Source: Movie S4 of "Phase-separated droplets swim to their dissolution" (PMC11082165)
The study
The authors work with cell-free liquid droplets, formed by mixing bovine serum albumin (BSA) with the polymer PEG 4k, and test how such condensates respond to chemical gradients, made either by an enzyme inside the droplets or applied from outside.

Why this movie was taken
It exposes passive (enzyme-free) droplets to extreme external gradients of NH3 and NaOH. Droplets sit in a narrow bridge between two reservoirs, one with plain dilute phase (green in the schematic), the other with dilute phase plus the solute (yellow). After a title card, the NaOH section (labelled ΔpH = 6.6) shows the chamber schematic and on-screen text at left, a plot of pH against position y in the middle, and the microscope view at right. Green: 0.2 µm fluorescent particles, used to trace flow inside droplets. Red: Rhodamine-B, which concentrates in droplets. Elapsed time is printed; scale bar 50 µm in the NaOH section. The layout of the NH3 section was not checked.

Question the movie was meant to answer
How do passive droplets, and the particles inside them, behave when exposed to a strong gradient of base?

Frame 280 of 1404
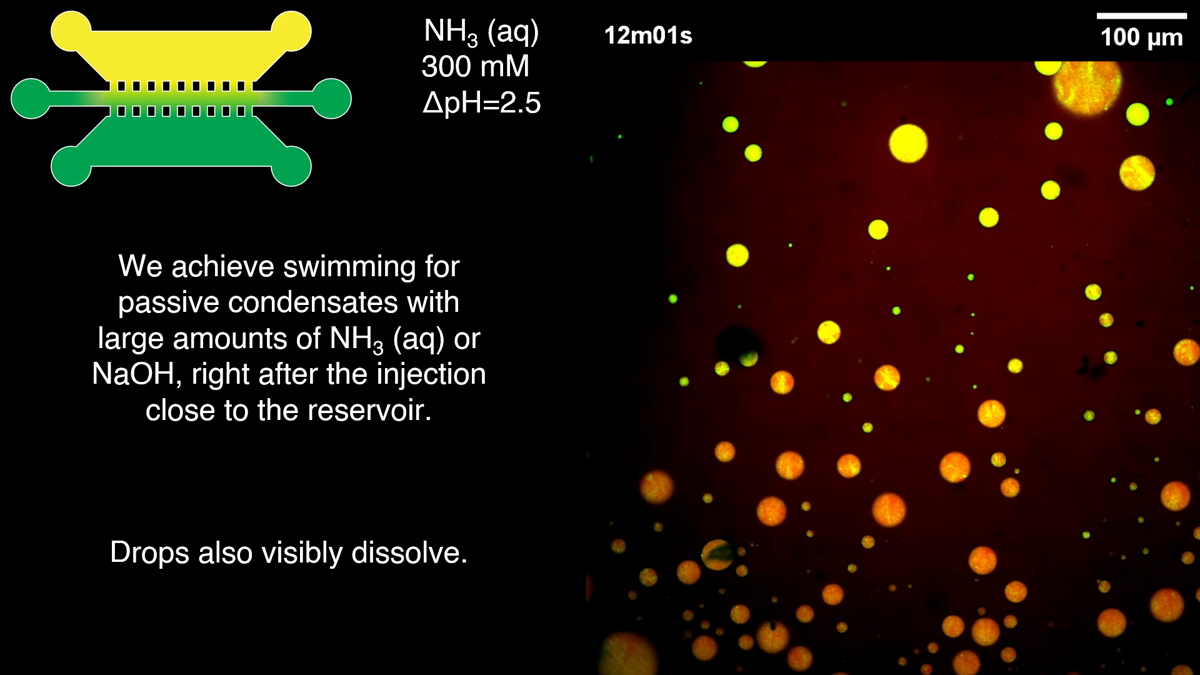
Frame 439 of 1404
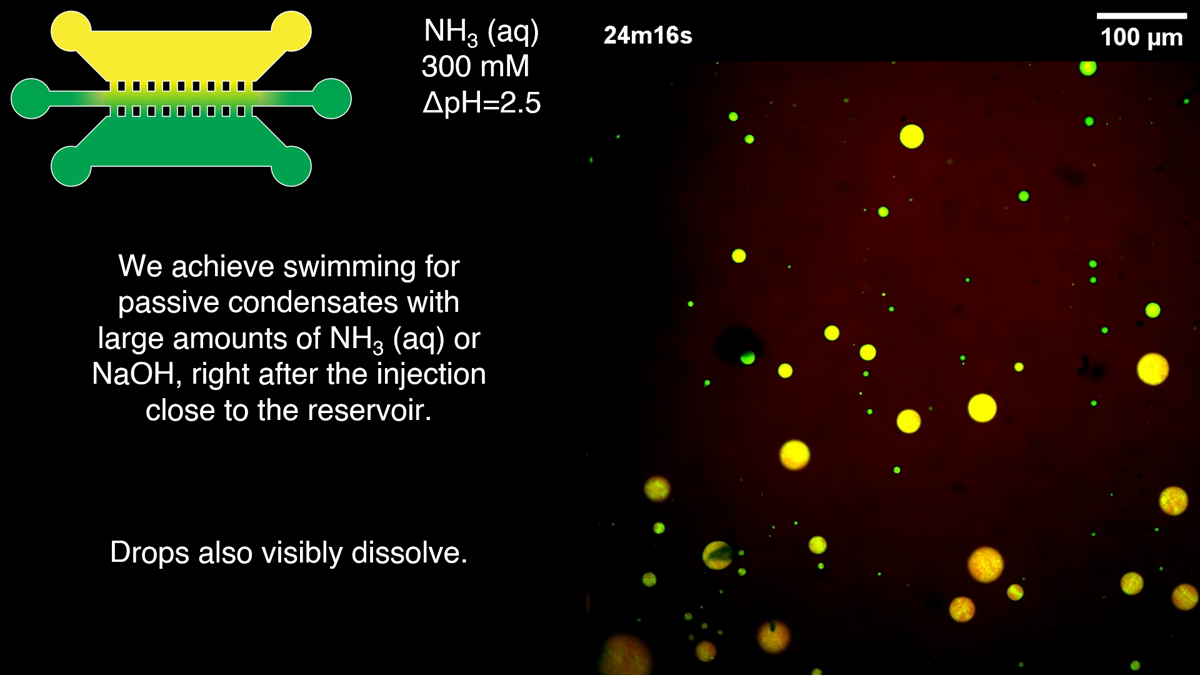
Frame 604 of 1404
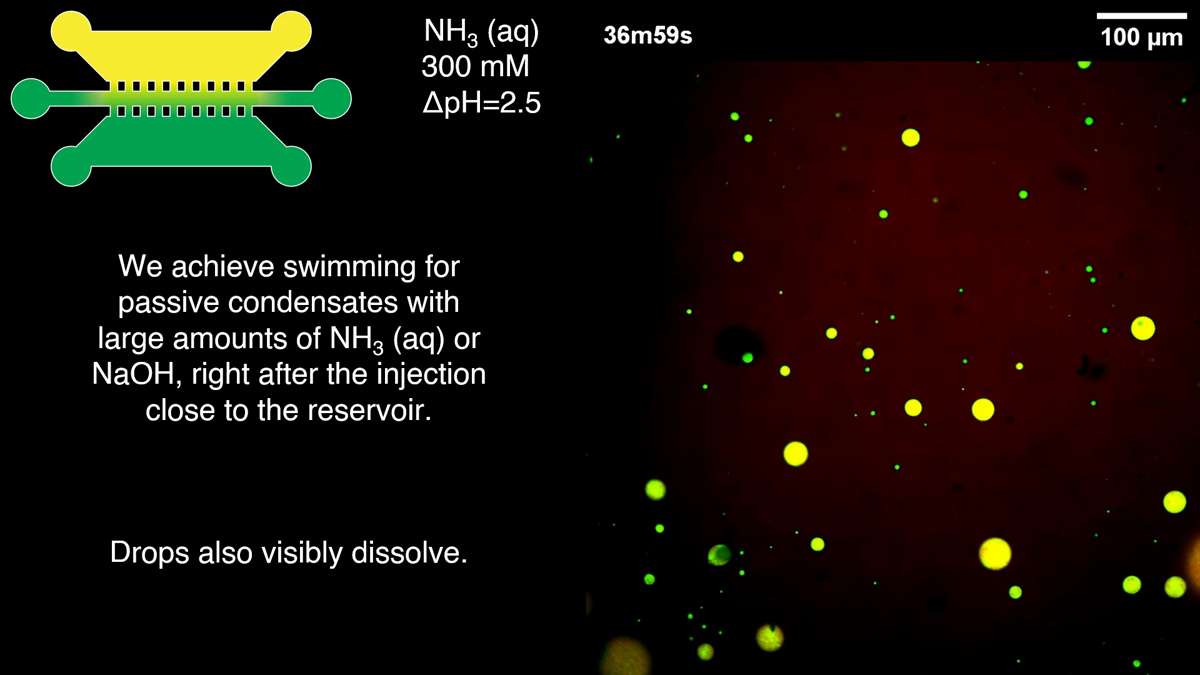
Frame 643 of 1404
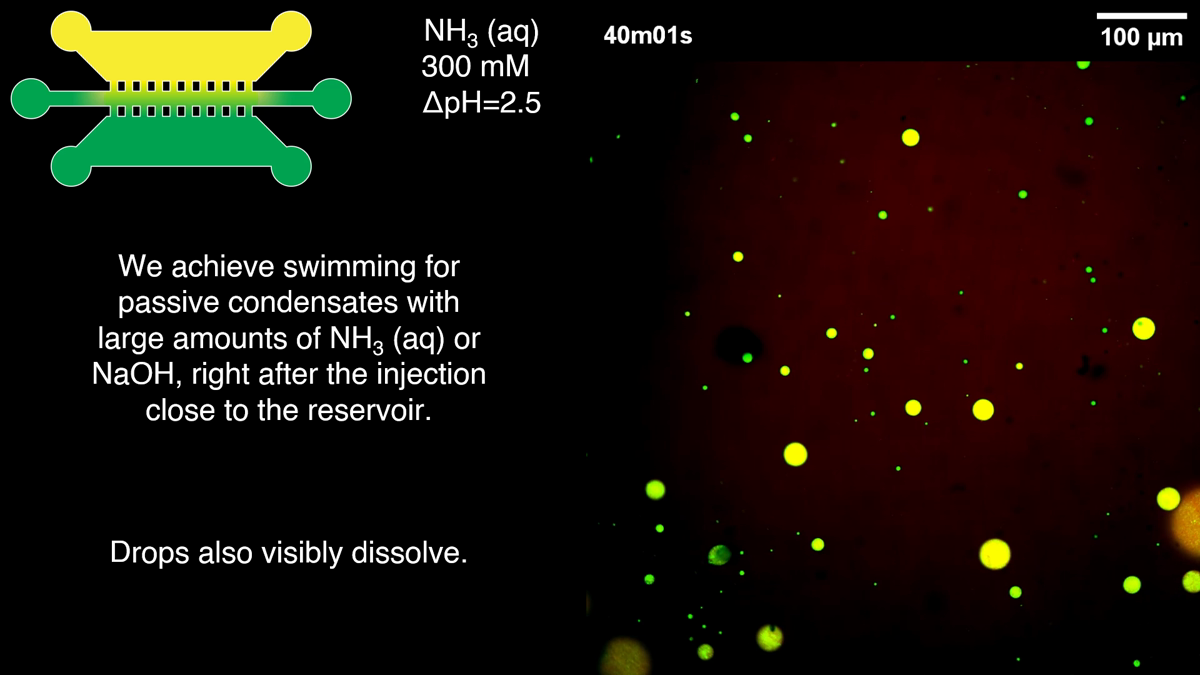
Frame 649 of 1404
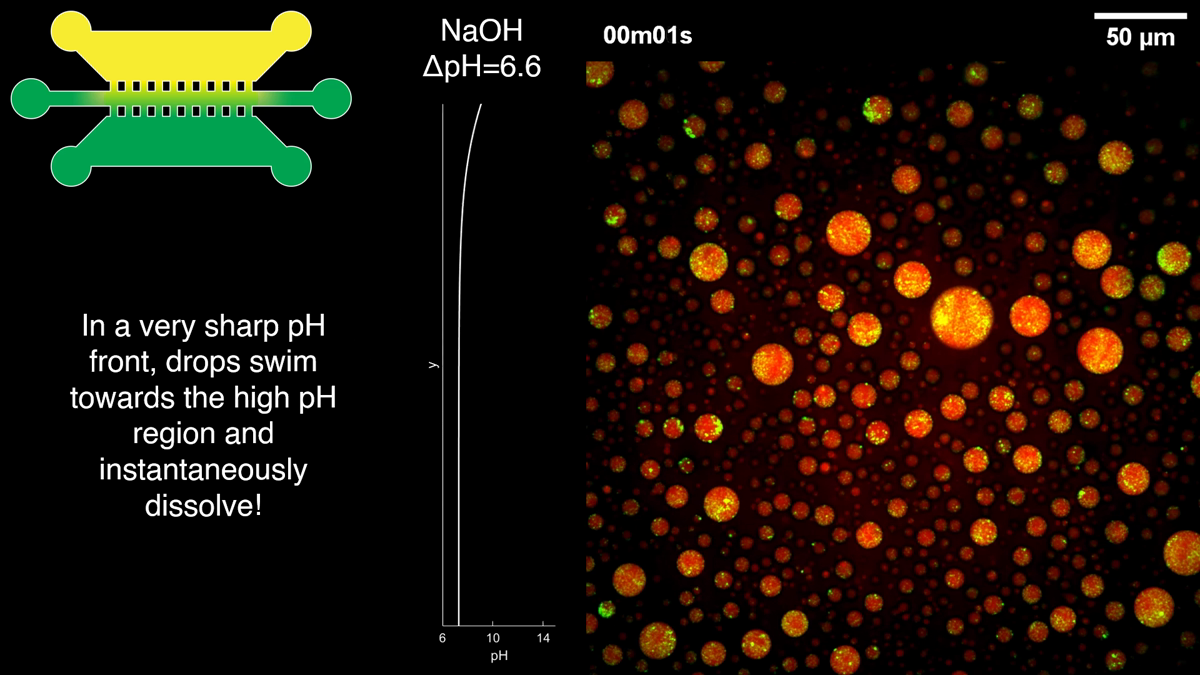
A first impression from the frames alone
NH3 dissolution slows as droplets get smaller and appears to stall at particle-rich remnants. Seen: the second-largest droplet narrows from about 43 to 27 µm between 12 and 24 min, but only to roughly 20 µm by 40 min (estimated from the contact sheets). Small remnants stay in view for 20 min or more with little further change. Established: a simple droplet dissolving by diffusion into a constant sink should shrink faster in diameter as it gets smaller, then vanish. Inference: something opposes the end stage, such as particles packing into a jammed core or shell, a dilute phase approaching saturation with BSA, or NH3 reaching a new equilibrium inside a still two-phase region. The remnant may be a distinct particle-BSA composite, not a leftover droplet.

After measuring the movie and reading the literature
Protein droplets shrink in ammonia, then nearly stop
In strong ammonia, 13 of 34 tracked protein droplets shrank fast and then nearly stopped at about a third of their largest width; what the remnants are made of is untested.

What cannot be said comes first: nothing in these movies identifies what the remnants contain. There is no bead-free control, labelled protein, bleaching or depth stack, and tracer retention is measured in only one of the 13 stalled droplets.

What is seen is solid. In 300 mM ammonia, droplets near the source shrink rapidly and then slow. The droplet named by the first reader falls from 44.1 to 27.5 to 20.2 µm at 12, 24 and 40 minutes; it slows but has not stalled. Of 34 tracked droplets, 13 in the upper field nearly stop, and all 13 fit a decay to a plateau better than a straight line in diameter squared. Five droplets fit the straight line about as well, and the late-exposed ones are still shrinking.

The 13 end at 0.30-0.40 of their maximum diameter. This suggests each droplet carries a fixed share that resists dissolution. The evidence is weaker than the slope of 0.94 implies: only five remnants are safely above the blur, and those five began at nearly the same size.

A fluid simply filling with dissolved protein is disfavoured as the sole cause, because four neighbours are flat while the named droplet keeps shrinking. Packed beads alone also look unlikely: the stated dilution and the spots released by one NaOH droplet give at least 30 times too little bead volume. Bead loading in the ammonia section is unmeasured, however. A remnant stuck to the coating and thinning at fixed width is not excluded.

I favour a dense protein-tracer residue at about 40%. Remaining red dye follows final volume fraction (rho 0.90, n = 12), but this may be a thickness effect, and some remnants show almost no dye above background. Green rose as expected for retained tracer in 9 of 24 tracks and did not in 15, where saturation and blur interfere. One merger in ammonia and one in NaOH hint at liquid behaviour, but neither involves a droplet shown to have stalled.

Other movies do not test it: S2 shows no dissolution, S3 ends too early. In NaOH some small droplets leave compact green balls, uncounted.

The source paper reports dissolution but, in the text and Fig. 3 that I read, not the stall; Fig. 2 was not opened. Cargo-limited shrinkage is known in nanotube-laden droplets. What remains new is the measured near-stop in this system, with its cause open.

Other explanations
1. Jammed or loosely clustered tracer (about 20%). For: similar ratio in 13 of 13; some remnants green with little red. Against: filling 3-4% of volume needs about 2% beads at the start. Methods: 20,000-fold dilution, about 3% condensate; with a 1% stock (assumed) and full partitioning, about 2e-5. In NaOH a 37 µm droplet releases about 310-430 visible spots; ten times that is still under 1e-3. This is one droplet, from the other section; bead loading in the NH3 section is unmeasured, and open clusters would need fewer beads.
2. Dilute phase saturating with BSA, or a new NH3 equilibrium (about 15% as sole cause). For: slowing almost everywhere. Against: over the same minutes x910 loses 13.2 µm²/min of d² while 4 of 4 nearby small droplets (x748, x734, x1022, x1089) change by -0.4 to +0.6.
3. Pinned remnant thinning at fixed width (about 15%). For: remnants stop moving; a spot near x1140, y325 stays fixed while a droplet moves over it. Against: contact angle about 180 degrees on PEGDA 12k. No depth data, so not excluded.
4. Blur and display saturation (about 10%) for the 8 small remnants; cannot by itself hold 5 bodies at 9-10 µm.

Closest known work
PMC12368995 (opened by keyword): nearest. Water-in-oil droplets carrying nanotubes lose water, radius about linear until consolidation, leaving solids with r/r0 0.15 or 0.3 set by cargo concentration. Same: cargo-limited end size. Differs: aqueous protein condensate, chemical dissolution, composition of remnant unknown. What is left as new: the measured slowing and near-stop of 13 of 34 PEG-BSA droplets in NH3, at similar relative size; not a new mechanism.
PMC11082165 (source, opened): same movie; dissolution reported, stall not found in the parts read.
PMC11262062 (opened by keyword): dissolving microdroplets on an electrode; passages returned did not address remnants.
PMC9156751 (abstract only): arrested fractions in Dhh1 condensates; not BSA dissolution.

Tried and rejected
Simple linear d²: rejected for 13 of 13 plateaued droplets, not for 5 of 34. Dilute-phase saturation as sole cause: disfavoured by 4 of 4 neighbours. Final volume against early green: no correlation, n = 12, narrow range. Tracer retention: agrees in 9 of 24 tracks, not in 15 of 24. Faint-spot bead calibration: spread too wide, about 70 to 4800. Merged-volume test at frames 559-568: expected change about 3%, cannot decide. First tracking script failed. x1083, y65 excluded, clipped by frame edge. Could not be run: bead-free control, protein label, bleaching, depth stack.

